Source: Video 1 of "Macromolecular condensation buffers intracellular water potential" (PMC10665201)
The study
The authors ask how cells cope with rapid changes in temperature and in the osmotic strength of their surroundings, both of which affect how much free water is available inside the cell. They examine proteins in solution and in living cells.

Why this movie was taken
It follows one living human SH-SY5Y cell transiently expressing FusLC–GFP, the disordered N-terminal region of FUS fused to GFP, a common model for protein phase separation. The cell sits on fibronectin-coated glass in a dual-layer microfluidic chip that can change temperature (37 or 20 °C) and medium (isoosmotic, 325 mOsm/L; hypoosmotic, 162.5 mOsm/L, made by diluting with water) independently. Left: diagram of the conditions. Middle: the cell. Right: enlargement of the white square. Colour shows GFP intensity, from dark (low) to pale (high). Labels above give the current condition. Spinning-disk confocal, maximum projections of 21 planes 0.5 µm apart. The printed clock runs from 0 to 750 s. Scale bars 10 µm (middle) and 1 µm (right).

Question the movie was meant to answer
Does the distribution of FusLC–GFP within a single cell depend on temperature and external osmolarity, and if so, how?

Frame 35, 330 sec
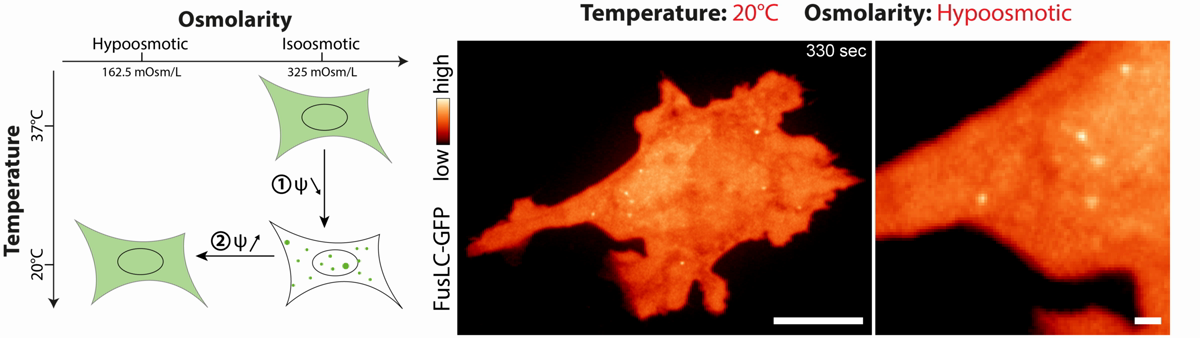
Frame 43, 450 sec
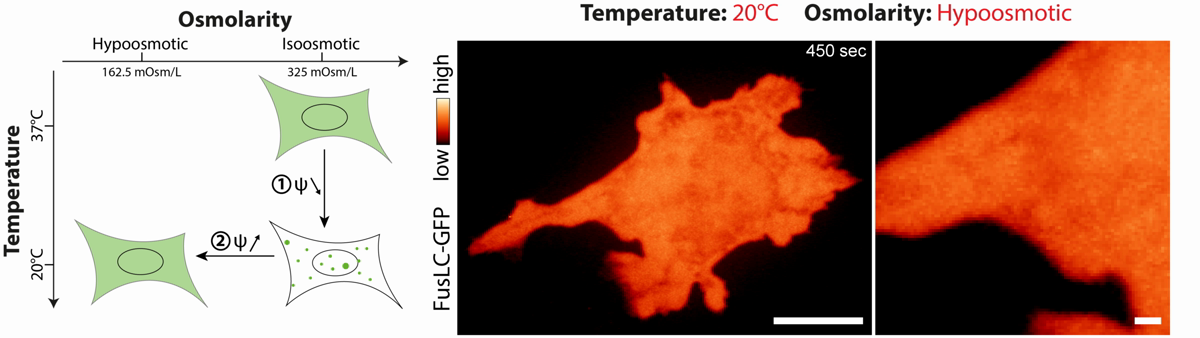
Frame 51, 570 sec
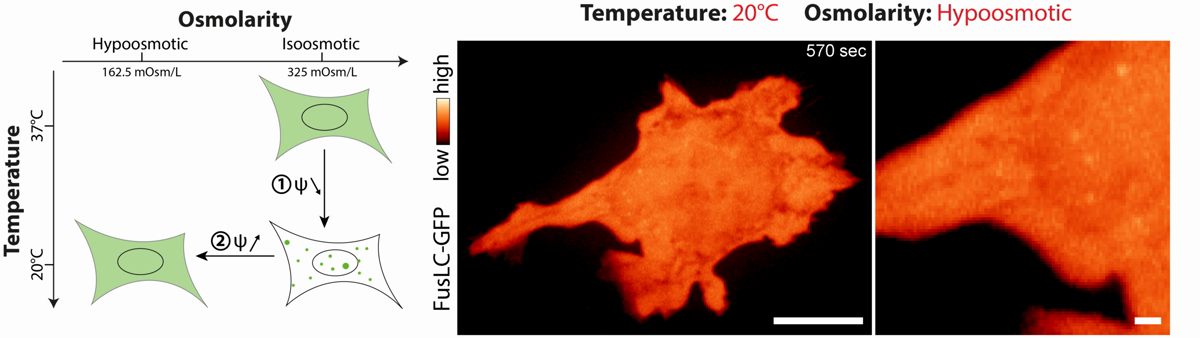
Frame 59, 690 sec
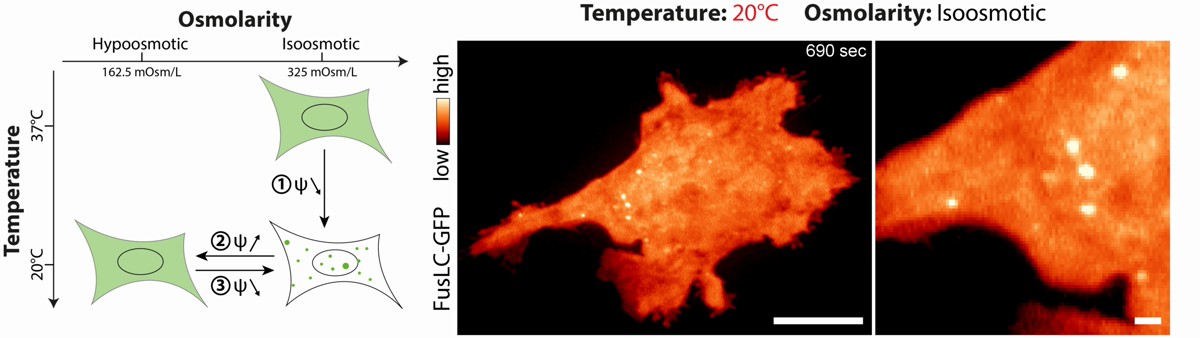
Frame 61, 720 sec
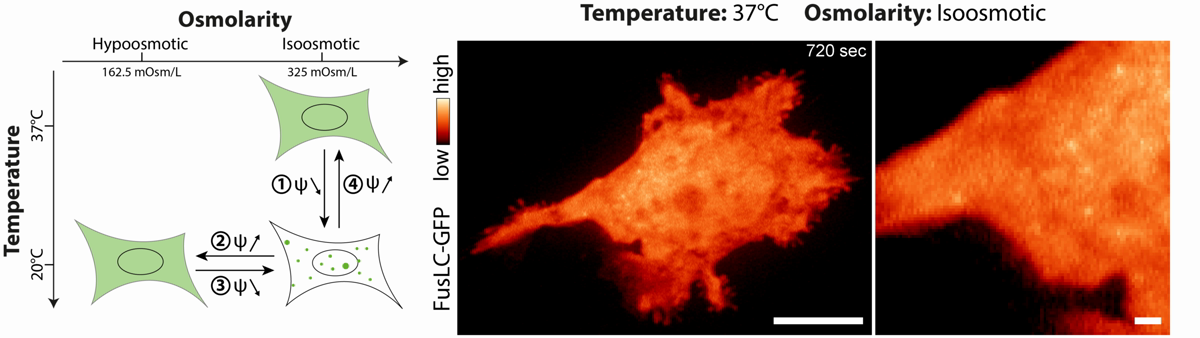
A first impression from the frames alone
Last to dissolve, first to re-form: condensation has a stable spatial order within one cell. Frames: in hypoosmotic medium the lamellar and process puncta are almost all gone by 360 s, while traces in the row last until about 390-420 s. On recovery the row returns first (faint at 570 s, clear at 600 s), then the process-base site (660 s), then a site farther out in the process (about 690 s). The lamellar sites stay weak or empty. Inference: the cell probably does not have one saturation threshold. The row region may sit closest to condensation because of higher local protein or crowding, slower water exchange or a favourable surface. The order of loss alone could reflect droplet size, but the row also nucleates first from an apparently empty state, which size cannot explain. This implies internal differences in free water or nucleation barrier.

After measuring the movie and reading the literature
Four of thirteen droplets return first, in place
In one cell and one cycle of dilution and recovery, four neighbouring protein droplets out of thirteen followed came back early and strongly within about 0.3 µm of where they had been, but the order was different on cooling, so this is not shown to be a fixed map of the cell, and the cause is untested.

What cannot be claimed comes first. This is one cell, one movie and one osmotic cycle, so a stable order was never tested by repetition, and no sensor or scaffold marker tests its cause.

FusLC-GFP droplets were made by cooling, dissolved by diluting the medium, and made again by restoring it. Of 13 sites followed, four neighbours (three in the row, one further along the same arc) return early and fully. They are faint at 570 s, stand out from every other matching pattern at 600 s, and at 690 s are at least as bright as before, with spacing kept within about 0.3 µm. Five right-hand and lamellar sites, clear before dilution, stay at background until about 690 s. The process-base site follows at 630-690 s, displaced.

The wider claim fails on three counts. The fourth row spot vanished early and never returned. The row was not clearly last to dissolve: a large lamellar droplet is the brightest survivor at 360 s, and the row leads only at 390 s. And the order was opposite before cooling: at 37 °C the upper-right, lower-lobe and process-base sites were already bright while the row was barely visible. A fixed internal map of free water would be expected to favour the row on cooling too.

The reader argued that the row nucleates from an empty state. This is undecided. Row traces last to 420 s, and pooled images from 450-540 s show a small excess at the four places (P about 0.005). But looser single-frame tests miss it, three row spots alone give only P=0.04, and poorly returning sites give P=0.07-0.12, so it is not specific. Persistence goes with recovery across sites (rho 0.64), yet this is just the row against the rest: among seven other sites it disappears (rho -0.11).

A surviving cluster or fixed binding structure still best fits exact same-place return, at about 40%. Cell changes during dilution are a strong rival (25%): total signal fell, margins became spiky, and recovery is poorer to the right. A local water or crowding difference is possible (15%) but unmeasured. Size does not explain return.

The source prints the row at 30, 390 and 690 s in Fig. 3e without comment and notes long-lived individual condensates in Extended Data Fig. 11a. No per-site order was found in its text. The nearest opened paper shows preferred seeding sites of unequal thermal stability for plant photobodies. What is left as new is the same-spot osmotic return of four FusLC droplets. Video 2 has no cycle and cannot test it.

Verdict: early same-place return is real for 4 of 13 sites; stable order and internal water differences are not supported. Repeated cycles with a scaffold marker would decide.

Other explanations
1. Cell state changed during the hypoosmotic period (volume regulation, leakage, bleaching, margin retraction), so the lamellar side was less supersaturated later: about 25%. FOR: total signal falls from about 4.9M to 4.2M display units; spiky margins after 600 s; recovery falls towards the right (rho -0.74, P=0.004). AGAINST: lamellar background is similar at 270 and 690 s (121/113, 110/110); does not by itself give exact positions.
2. Local threshold from free water, crowding or concentration (the reader's reading): about 15%. FOR: row background brighter (147 vs 107 upper-right at 0 s; background at 0 s vs recovery rho 0.59, P=0.03); the early/late split is regional. AGAINST: projections mix thickness with concentration; background at 540 s does not predict recovery (rho 0.24, P=0.43); the row was among the weakest at 37 °C; row4 failed. No water or crowding sensor, so untested.
3. Droplet size: about 5% for return. It may explain part of dissolution (a large lamellar spot is brightest at 360 s). Plateau amplitude vs recovery is negative or absent (rho -0.53, P=0.06; -0.29, P=0.33).
4. Medium front: about 5%. Retention at 330 s is unrelated to x (rho -0.30, P=0.32); a front should cross about 45 µm well within 30 s (inference; flow direction and chamber section unknown).
5. Focus, drift or display: about 5%. Registered frames, smooth row motion and a 21-plane projection argue against it; lamellar spots near the glass could be under-sampled.
6. Chance difference in a single cycle: about 5%.

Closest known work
Nearest opened: PMC11058242 (passages): plant phytochrome B photobodies form at preferred subnuclear seeding sites with different thermosensitivity. Same: non-random sites of unequal stability in one compartment. Differs: plant nucleus, occurrence frequencies, no cycling of the same droplets. Left as new here: the same four FusLC spots in a human cell followed through one osmotic dissolve/re-form cycle, with an order unlike that on cooling.
PMC10427612 (passages opened): NELF clusters precede condensation in living cells; no site memory over a cycle in retrieved passages.
PMC7948973 (passages opened): review of rapid reversible hyperosmotic condensation and seeding of one condensate by another; no repeated-site order in retrieved passages.
PMC10665201 (source; passages and figures): same cell in Fig. 3e; order not analysed.
Listings only, not opened: PMC8782181 (pre-existing complexes as seeds for P-bodies and stress granules); PMC11116469 (FET clusters in sub-saturated solution).

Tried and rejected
Persistence as a site-by-site predictor: rejected, since it vanishes outside the row and process base (rho -0.11, n=7). Residual as proof of seeding: not accepted, because poorly returning sites tested the same way are not clearly different and looser single-frame tests found nothing. Initial amplitude as predictor: none over 13 sites (rho -0.28, P=0.35); negative but not significant without edge sites (rho -0.59, P=0.07, n=10). Flow tracking can lock onto the edge near process base, row4 and right tip; patch tracking lost the displaced process-base site. Single-site nulls at the cold plateau were weak because they include edges, so joint patterns were used. Display saturation limits bright amplitudes. Ten literature searches found no paper with this site order, but they cover only titles and abstracts of open papers.

